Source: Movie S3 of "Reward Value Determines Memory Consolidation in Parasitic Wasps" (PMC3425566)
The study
The authors let female parasitic wasps lay eggs in one of two cabbage white butterfly hosts, Pieris brassicae or P. rapae, while they experience an odour, and later test their memory of that odour. One of the wasps, Trichogramma evanescens (about 0.5 mm long), lays its eggs inside butterfly eggs. The odour it learns comes from mated female butterflies, which carry an anti-aphrodisiac pheromone transferred by males during mating.

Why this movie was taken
It illustrates natural behaviour behind the conditioning procedure and is not itself a memory test. It is a close-up colour video of a female Trichogramma wasp (species not given in the caption) with a mated female P. brassicae, the large cabbage white. The butterfly is by far the larger insect. There is a single view, with no stain, fluorescent marker or drug treatment mentioned. The file plays for about 50 s, and many frames are repeats; whether it runs in real time or is edited from several shots is not stated. No clock or scale bar is given.

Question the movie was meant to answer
How does the wasp behave when it meets a mated female butterfly, and how does the butterfly respond?

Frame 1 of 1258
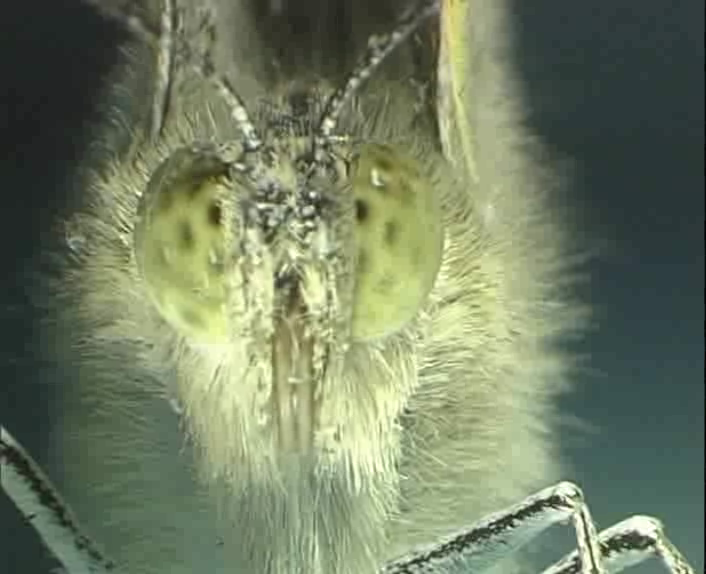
A mated female large cabbage white faces us at rest, and she is both the odour source and the landscape for a wasp far smaller than her head. Her compound eyes show the dark pseudopupils of a living eye, where ommatidia aimed at the viewer absorb the light. Her antennae, the main organs of smell, are raised, while the brown proboscis is stowed between the bristly labial palps, so she is not feeding. Long hair-like scales clothe her head and thorax, and her legs are bent at the joints, with no sign of grooming or flight.

During mating, a male passes her an anti-aphrodisiac, known from other work to be benzyl cyanide in this species, which deters rival males. Trichogramma females can exploit that scent: a mated butterfly will soon lay eggs, and a wasp that climbs aboard can be carried to hosts it could hardly reach by its own weak flight. The dense hairs could give it footholds, though they might also let the butterfly feel it through any innervated bristles among them.

I cannot identify a wasp with confidence yet, so this frame serves as an undisturbed baseline. The movie asks whether the wasp approaches and mounts her, and whether she tolerates or dislodges it.

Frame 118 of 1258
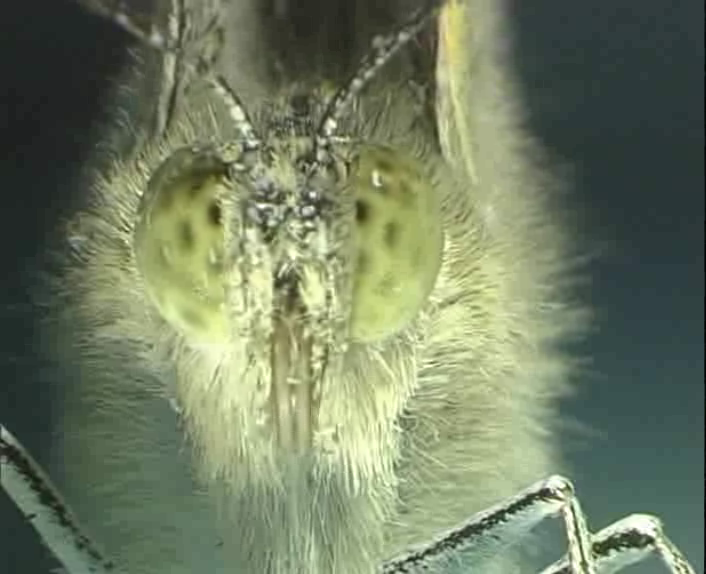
The butterfly stays at rest for about five seconds of playback, and I still see no wasp I can identify on or beside her, so the encounter has not visibly begun. Her head is steady: the pseudopupils keep their places in both eyes, as expected if the eyes' angle to the viewer has not changed, and the proboscis stays between the palps.

The bent foreleg or midleg beside her head is drawn slightly up and toward the body. More than half of that small shift comes in the first second or so and the rest creeps on, while the knee of the leg behind it and both antennae hold almost still. This is probably a slow postural adjustment by a living, resting insect, with leg muscles resetting joint angle against her weight. It does not resemble grooming or an attempt to dislodge something.

Her stillness gives us a useful reference for any later kick, head jerk or antennal sweep, but it cannot yet be called tolerance of a wasp.

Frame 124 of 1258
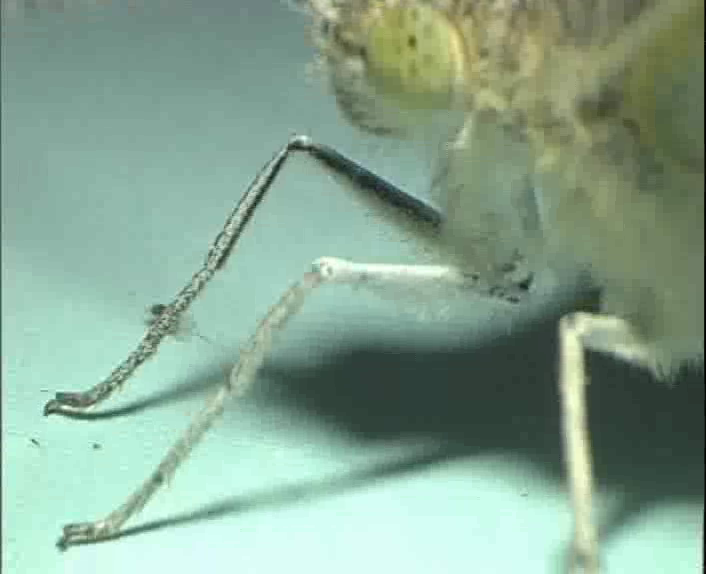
A wasp has probably come within reach of the butterfly: a tiny dark body with a greyer patch beside it sits partly hidden behind the tarsus of one of her front legs. It is only a small fraction of that segment's length, which fits a Trichogramma, though I would want to see it walk. The movie has cut to a new side view, so her changed posture is not a movement we watched.

The tarsus passes unbroken in front of the body, so the wasp is either on the far face of the leg or on the ground behind it. The ground is more likely, because a body held that high on the leg should cast its own shadow near the leg's shadow, and none is there.

She stands with her claws on the substrate, making each leg a natural ramp for a wasp that arrives on foot. She neither kicks nor lifts the foot, but no contact between the two is certain yet, so this says nothing about tolerance.

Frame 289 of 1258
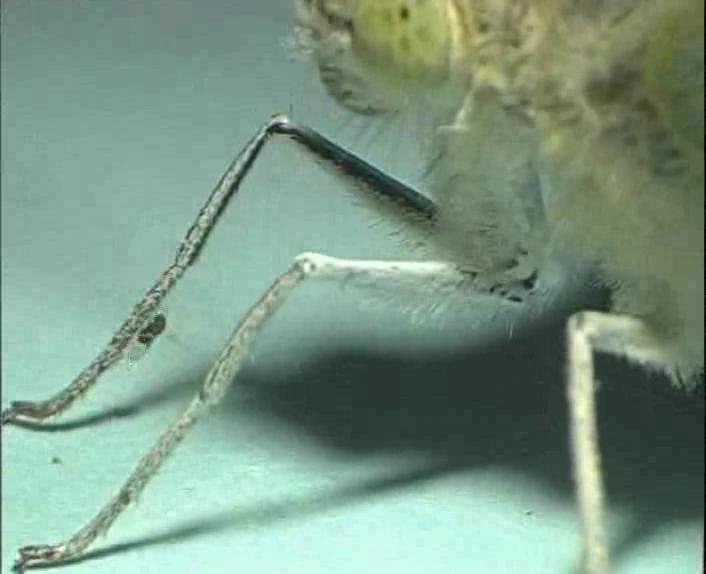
The wasp walks up to the butterfly over the ground and boards her by the foot. It passes behind the tarsus, emerges in the gap between the two legs and curves round toward the claws. All the way across, its shadow lies against its body, as expected of an insect walking on the substrate and not hanging in the air. It reaches the foot a little over three seconds of playback after the cut.

Then its shadow parts from it and slides away along the ground, so the wasp is climbing. It goes up the far side of the tarsus, mostly hidden, reappears at mid-tarsus within about a second, pauses there, and turns so that its pale wings trail footward and its head points toward her body.

The curved path could mean that scent or the sight of the large dark insect steers it to the nearest contact point, but a chance encounter would look the same, and the anti-aphrodisiac's role cannot be seen.

The butterfly keeps her feet planted and her joint angles essentially unchanged; the overall shift is reframing. She does not visibly react to being boarded, either because the touch is too faint or because she ignores it.

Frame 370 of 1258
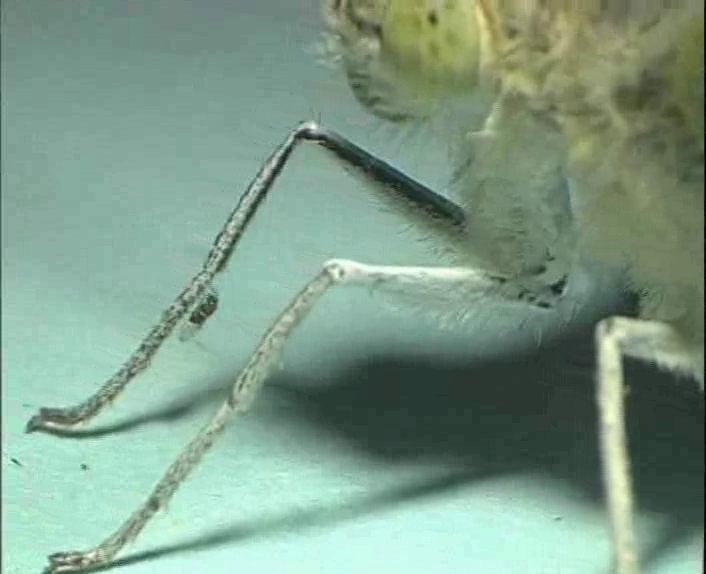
The wasp resumes its climb along the butterfly's tarsus, heading for her body. It advances roughly one body length along the underside in the first second or so, then slows and nearly stops just short of the joint with the tibia, its wings still trailing footward. Midway it seems to hang slightly off the surface, with thin appendages reaching to the leg. These are probably legs gripping scales or bristles, or antennae probing the cuticle, since Trichogramma females are known to sample surfaces by antennal contact. The late pause could therefore be sampling, rest or a difficult foothold; the frames cannot separate these.

The butterfly still does not kick, lift the foot or change her joint angles; she and the marks on the ground shift together at the end, which is reframing. The wasp's steps, including its advance toward her body, have triggered no visible defence so far.

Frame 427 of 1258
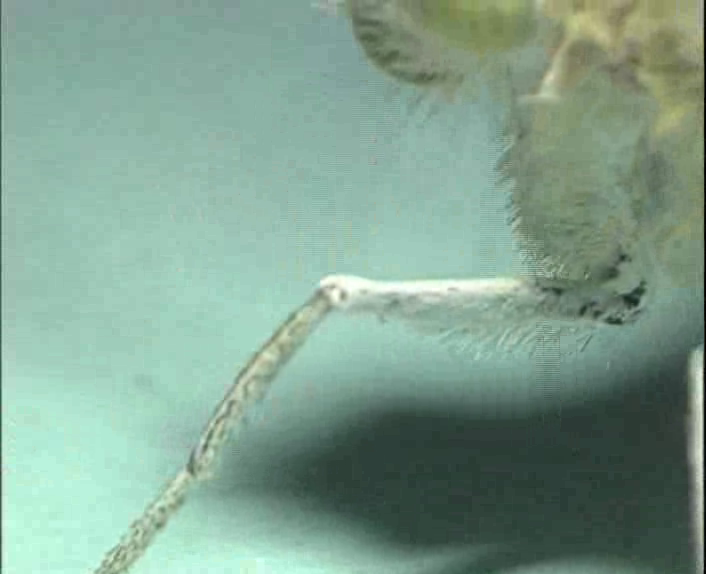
The butterfly now reacts visibly for the first time. After a cut to a closer view, which hides how long the wasp waited at the tibia–tarsus joint, the wasp comes round the joint onto the outer side of the lower tibia. Within about half a second of playback she has lifted that foot and drawn the leg back, and the withdrawal itself takes only about a quarter of that second. Its free end then hangs behind the other leg's femur for about 1.5 seconds, shifting slightly. By the last frame it is gone from there, leaving only faint motion traces, so she has probably swung the leg again.

Only the wasp-bearing leg is seen to move; the nearer leg stays planted, which argues against walking or take-off. This suggests a local withdrawal or cleaning reflex: touch-sensitive bristles probably signal to the thoracic ganglion, which flexes that leg. A spontaneous leg movement remains possible, but the timing, just as the wasp passes from tarsus to tibia, favours a response to it.

I cannot resolve the wasp after the leg lifts, so whether it clings or has been thrown off is unknown. Her earlier stillness was not lasting tolerance.

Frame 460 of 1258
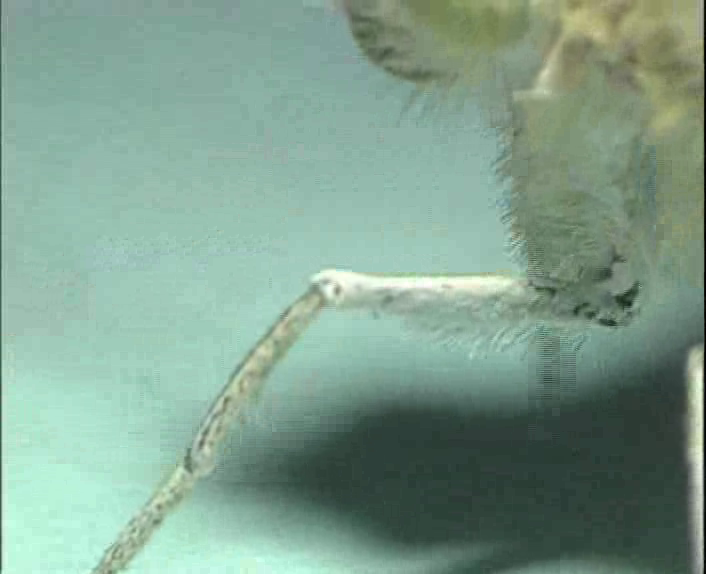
The wasp survived the butterfly's first leg withdrawal and is still climbing. When the leg swings back out, the wasp is riding on the outer side of the lower tibia, just above the tibia–tarsus joint. It walks about one body length toward the femur in just under a second, with its pale wings trailing footward. It probably holds on with its claws and adhesive foot pads, which grip well for so little mass, so the swing did not dislodge it or reverse its course.

The butterfly then draws this leg in slightly, pauses, and withdraws it fully within about a fifth of a second of playback, while the nearer leg stays planted. A second withdrawal of the same leg, again with the wasp moving on it, strengthens the case for a response to touch. The contact probably excites mechanosensory bristles that drive that leg's flexors, although a spontaneous leg movement cannot be excluded. The wasp's fate is again out of view.

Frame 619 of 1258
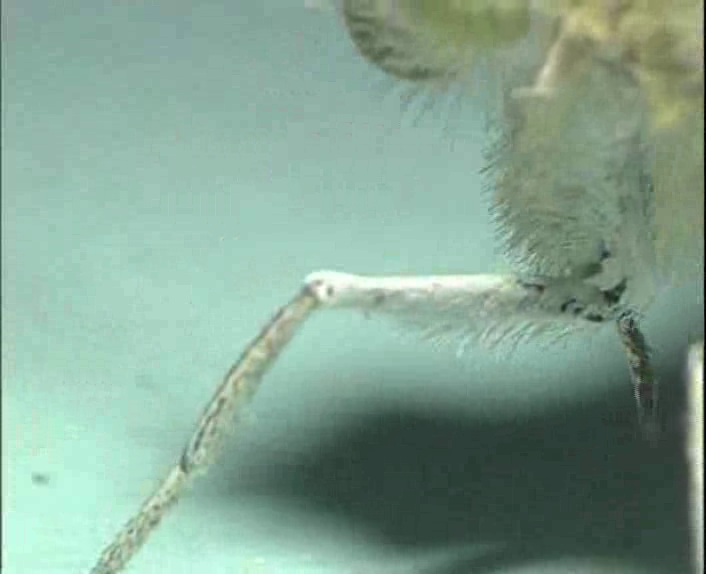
The butterfly now repeats her defence: over about six seconds of playback she draws the wasp-bearing leg back about five more times. Two of these come in quick succession, with the leg forward only for an instant between them. The nearer leg stays planted throughout. Repetition limited to the leg the wasp is on makes a chance movement less likely. It fits a touch-driven cleaning or withdrawal reflex, probably patterned in the thoracic ganglia and renewed by the wasp's contact. She may also scrape the leg against her body or another leg, but that would happen out of view.

The wasp survives at least four of these swings. It first reappears close to the knee, then stands on the outer tibia at the next two clear returns, a little farther from the knee by the second. At the last return it hangs on the underside, just above the tarsus, so it has lost ground, either by slipping or by walking. At the end the leg is withdrawn again, and a small dark speck lies away from both legs. It was already there while the wasp was still visible on the leg, so it is a mark or debris and not this wasp thrown off.

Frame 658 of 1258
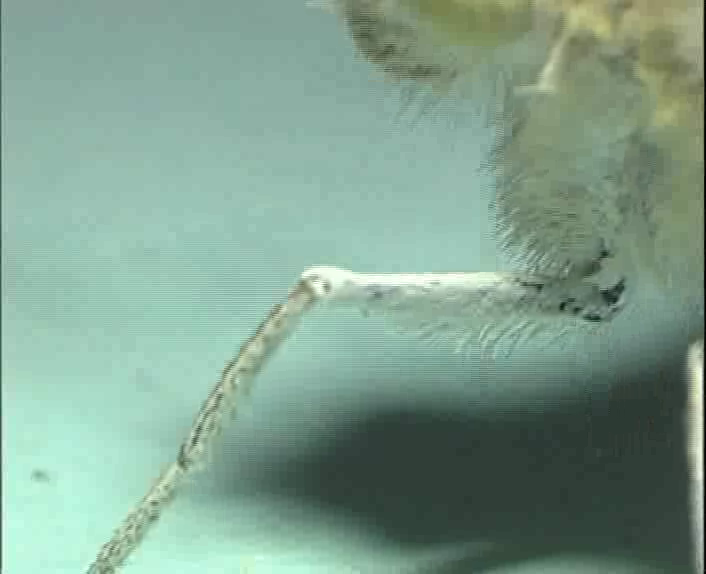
The butterfly holds the withdrawn leg off the ground for more than a second, then moves it again quickly. While it hangs behind the nearer leg's femur, the visible part swings slightly backward and then forward by about its own width. It then disappears from that spot within about a quarter of a second, leaving only faint motion traces, so I cannot tell whether she is putting it forward or tucking it closer.

This hold-then-swing resembles the first withdrawal. Flexor muscles probably keep the leg raised while thoracic circuits prepare the next stroke, although part of the limb could be scraping something out of view. The nearer leg still bears her weight without stepping.

No wasp is recognisable on the visible part of the leg. The dark speck away from the legs stays in place throughout and was there before the wasp was last seen on the leg, so it cannot show that the wasp has fallen. Successful dislodgement therefore remains unproven.

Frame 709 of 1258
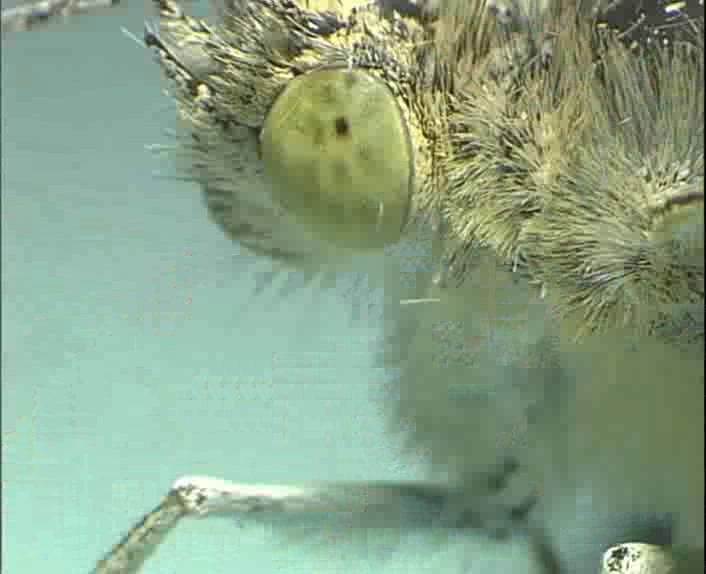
The butterfly puts the withdrawn leg forward again, which settles the last note's uncertainty: the quick swing was a return. Within about a third of a second of playback the limb is extended beside the planted leg, and she holds it there for well over a second, though repeated frames may exaggerate the stillness. Extensor muscles have probably restored her stance because the stimulus driving flexion has faded. I cannot find the wasp on the visible part of that leg, so it may have been shed, be hidden on the far side, or have climbed to her body. This is the first return on which no wasp is seen and also the first lasting rest, which fits a reflex kept going by contact, though it does not prove it.

The view then cuts to her head and thorax, where a clear pseudopupil and dense hair-like scales appear but no certain wasp. The nearer leg still stands bent, yet the other no longer stretches out beyond it. She has moved it at some point during the cut, so that movement was not filmed.

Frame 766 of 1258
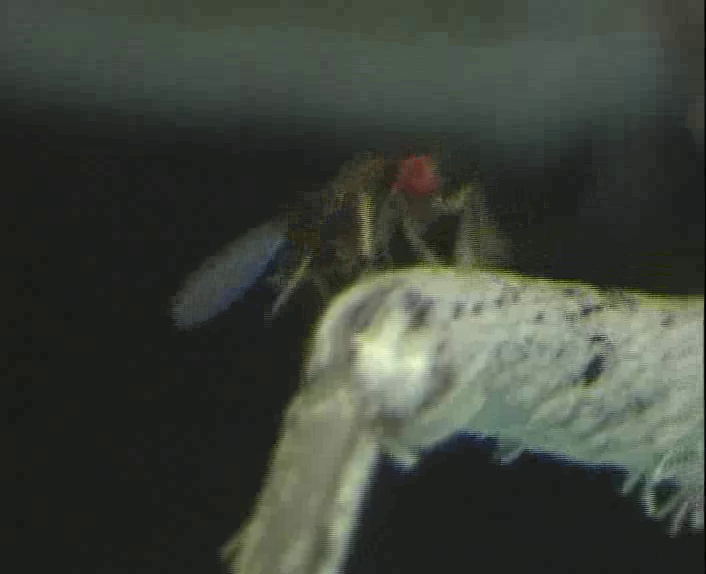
The wasp has reached the butterfly's knee, and after a cut its body plan is readable for the first time: a red compound eye, a slender body on long legs and pale wings folded back. It stands on top of what is probably the femur–tibia joint, with the scaly, hair-fringed femur ahead. It therefore faces the butterfly's body, in line with the earlier climb. The cut hides how it got there, and this may be another leg or another take.

The wasp's head barely advances relative to the joint, but a hind leg that reached down over the knee is then drawn up, probably taking a step. Thin appendages in front of its head reach toward the cuticle and look blurred, which suggests antennae tapping it. Contact chemoreceptors there could sample scale-borne odours, though forelegs overlap them.

The butterfly appears still before the cut, with the same pseudopupil position. Afterwards her knee angle holds with the wasp aboard, so contact alone does not always trigger withdrawal.

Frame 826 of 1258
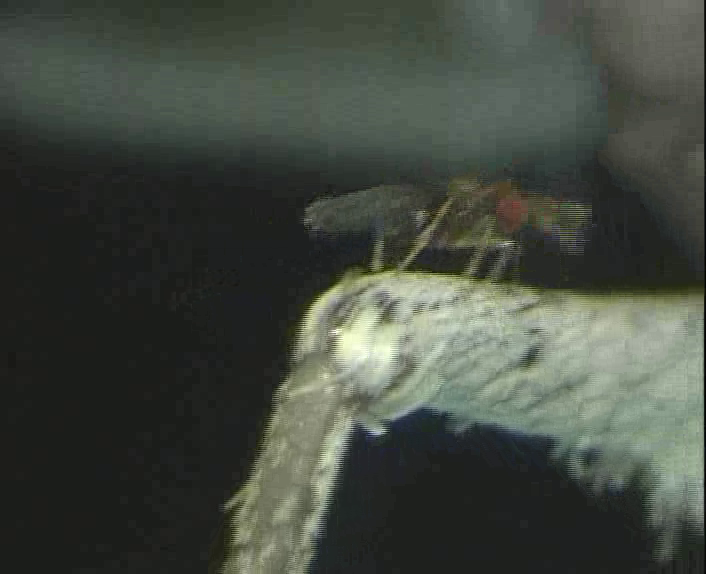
The wasp crosses the butterfly's knee onto the femur, alternating between probing and advancing. It first raises its head and fore-body over well-planted legs and lifts the appendages in front of its face clear of the cuticle, their tips thickened. It holds them forward for roughly half a second of playback, then levels its body, lowers them to the surface as a blur and steps ahead. By the end it has gained most of a body length and holds them forward again. Because they lift while the legs stay planted, they are antennae, which strengthens the tapping interpretation.

Raised antennae probably sample odour in the air, while lowered ones touch and taste the scales. Both could help it follow host scent, although the upright pause might simply aid balance over the bend.

The butterfly keeps the knee bent and gives no withdrawal, the slight late shift being mostly reframing. Careful steps on these scales may excite too few touch bristles, or her reflex may have waned.

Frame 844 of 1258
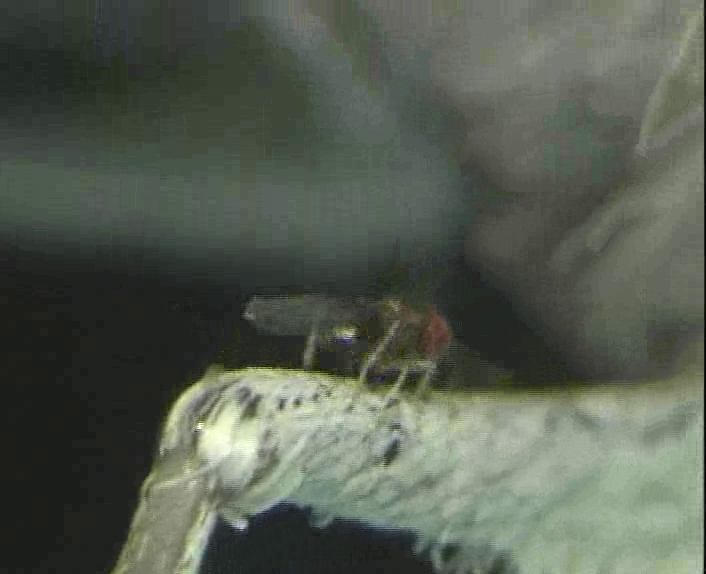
The wasp drops its antennae back to the butterfly's cuticle and walks on along the femur, repeating the lift, lower, advance sequence of the last note. The antennae, held forward at the start, come down in the first quarter second of playback and stay a blur at the surface, while the head sinks closer to the scales. A foreleg reaches ahead, then a leg behind it swings forward and replants while others hold. Measured against a fixed dark mark on the femur, the head gains about a third of the wasp's length from eye to wingtip in roughly 0.7 seconds, slowing briefly midway.

Stepping with the antennae down suggests the wasp tastes and feels the surface as it goes, perhaps for pheromone on the scales, though plain route-checking would look the same.

The butterfly's knee and scales shift together with her body behind, so this is reframing. She still does not withdraw this leg, even as the wasp loads new points along it.

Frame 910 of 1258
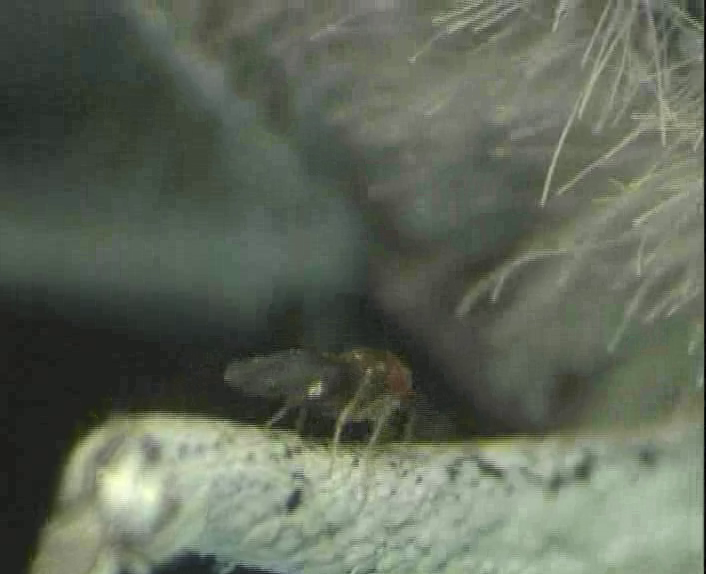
The wasp interrupts its walk along the femur to rear up with its antennae raised, then lowers them and moves on. It steps forward in the first half second of playback with its head near the scales, then makes little headway while its fore-body tilts up and the club-tipped antennae extend clear of the surface. It sinks at the rear, its wingtips nearing the femur, and holds this pose for at least 0.9 seconds. By the end it has levelled, its antennae are again a low blur, and it has stepped ahead, gaining about a third of its length overall.

This pause comes past the knee on nearly level femur, which weakens my suggestion that it was only balancing over the bend. It is probably sampling airborne odour between bouts of surface tasting, though visual orientation or rest would look similar.

The butterfly's knee angle and body position hold, so neither rearing nor renewed stepping provokes withdrawal. The hair-like scales ahead sharpen through refocusing, not movement.

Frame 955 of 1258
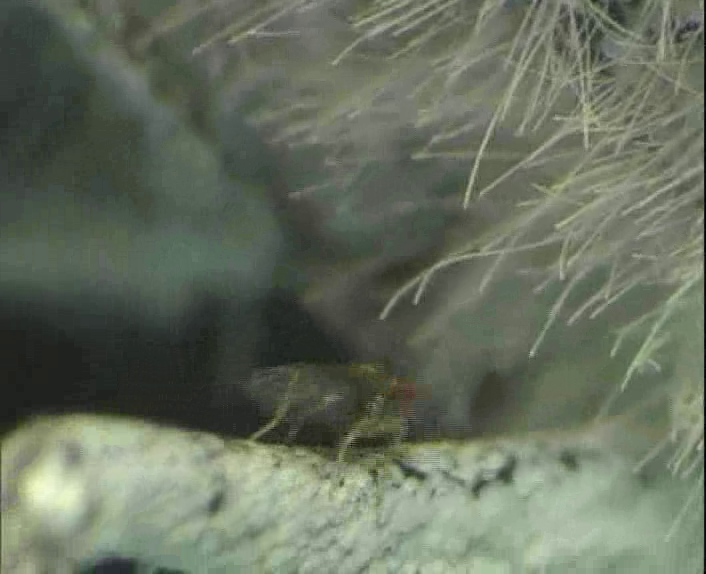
The wasp pauses to search the butterfly's femur closely, then walks on toward her hairy body. For roughly the first 0.9 seconds of playback its head makes almost no headway against the fixed dark mark, but its front end sinks until the face is close to the scales and the wings tilt up behind. This reverses the earlier rearing pose and suggests a bout of contact sampling, with antennal taste and touch sensilla against the scales, though the antennae themselves are not resolved. A leg reaches forward along its side midway, probably starting a step. The wasp then speeds up, gaining a little under half its length, and levels its body by the end.

Stops now occur both head-up and head-down, so they probably serve different kinds of sampling, although footing could explain this one.

The butterfly's femur and body hairs keep their spacing, so she still offers no withdrawal. The wasp has not yet reached the dense hairs.

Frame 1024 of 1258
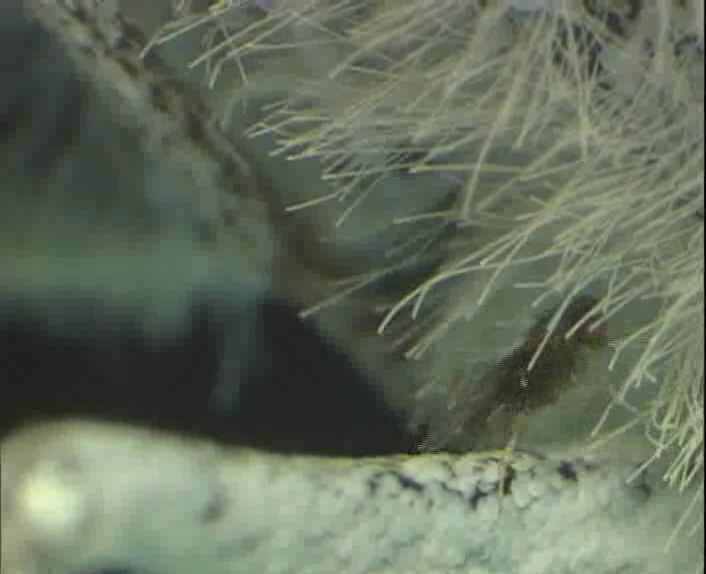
The wasp stops walking along the femur and reaches upward, apparently beginning to transfer from the butterfly's leg to her hairy body. It covers about half a body length in a quick burst of under half a second, then tilts steeply until its head is level with the hair tips. It stretches a little further forward and holds there for roughly the last half second. One long leg stays planted on the femur and the wingtips hang close to it, so the wasp is braced across the gap and not yet fully aboard.

Hairs now cross in front of its head and thorax, so it is reaching in behind the fringe. Its forelegs may be gripping hairs or cuticle, but they are hidden, and another sampling pause is possible. Unlike the earlier rearings, this one gains height beside a new surface, which favours climbing.

The butterfly's leg and hair fringe show no withdrawal or twitch. If her hairs are being touched, that has not set off the defence seen earlier at the lower leg.

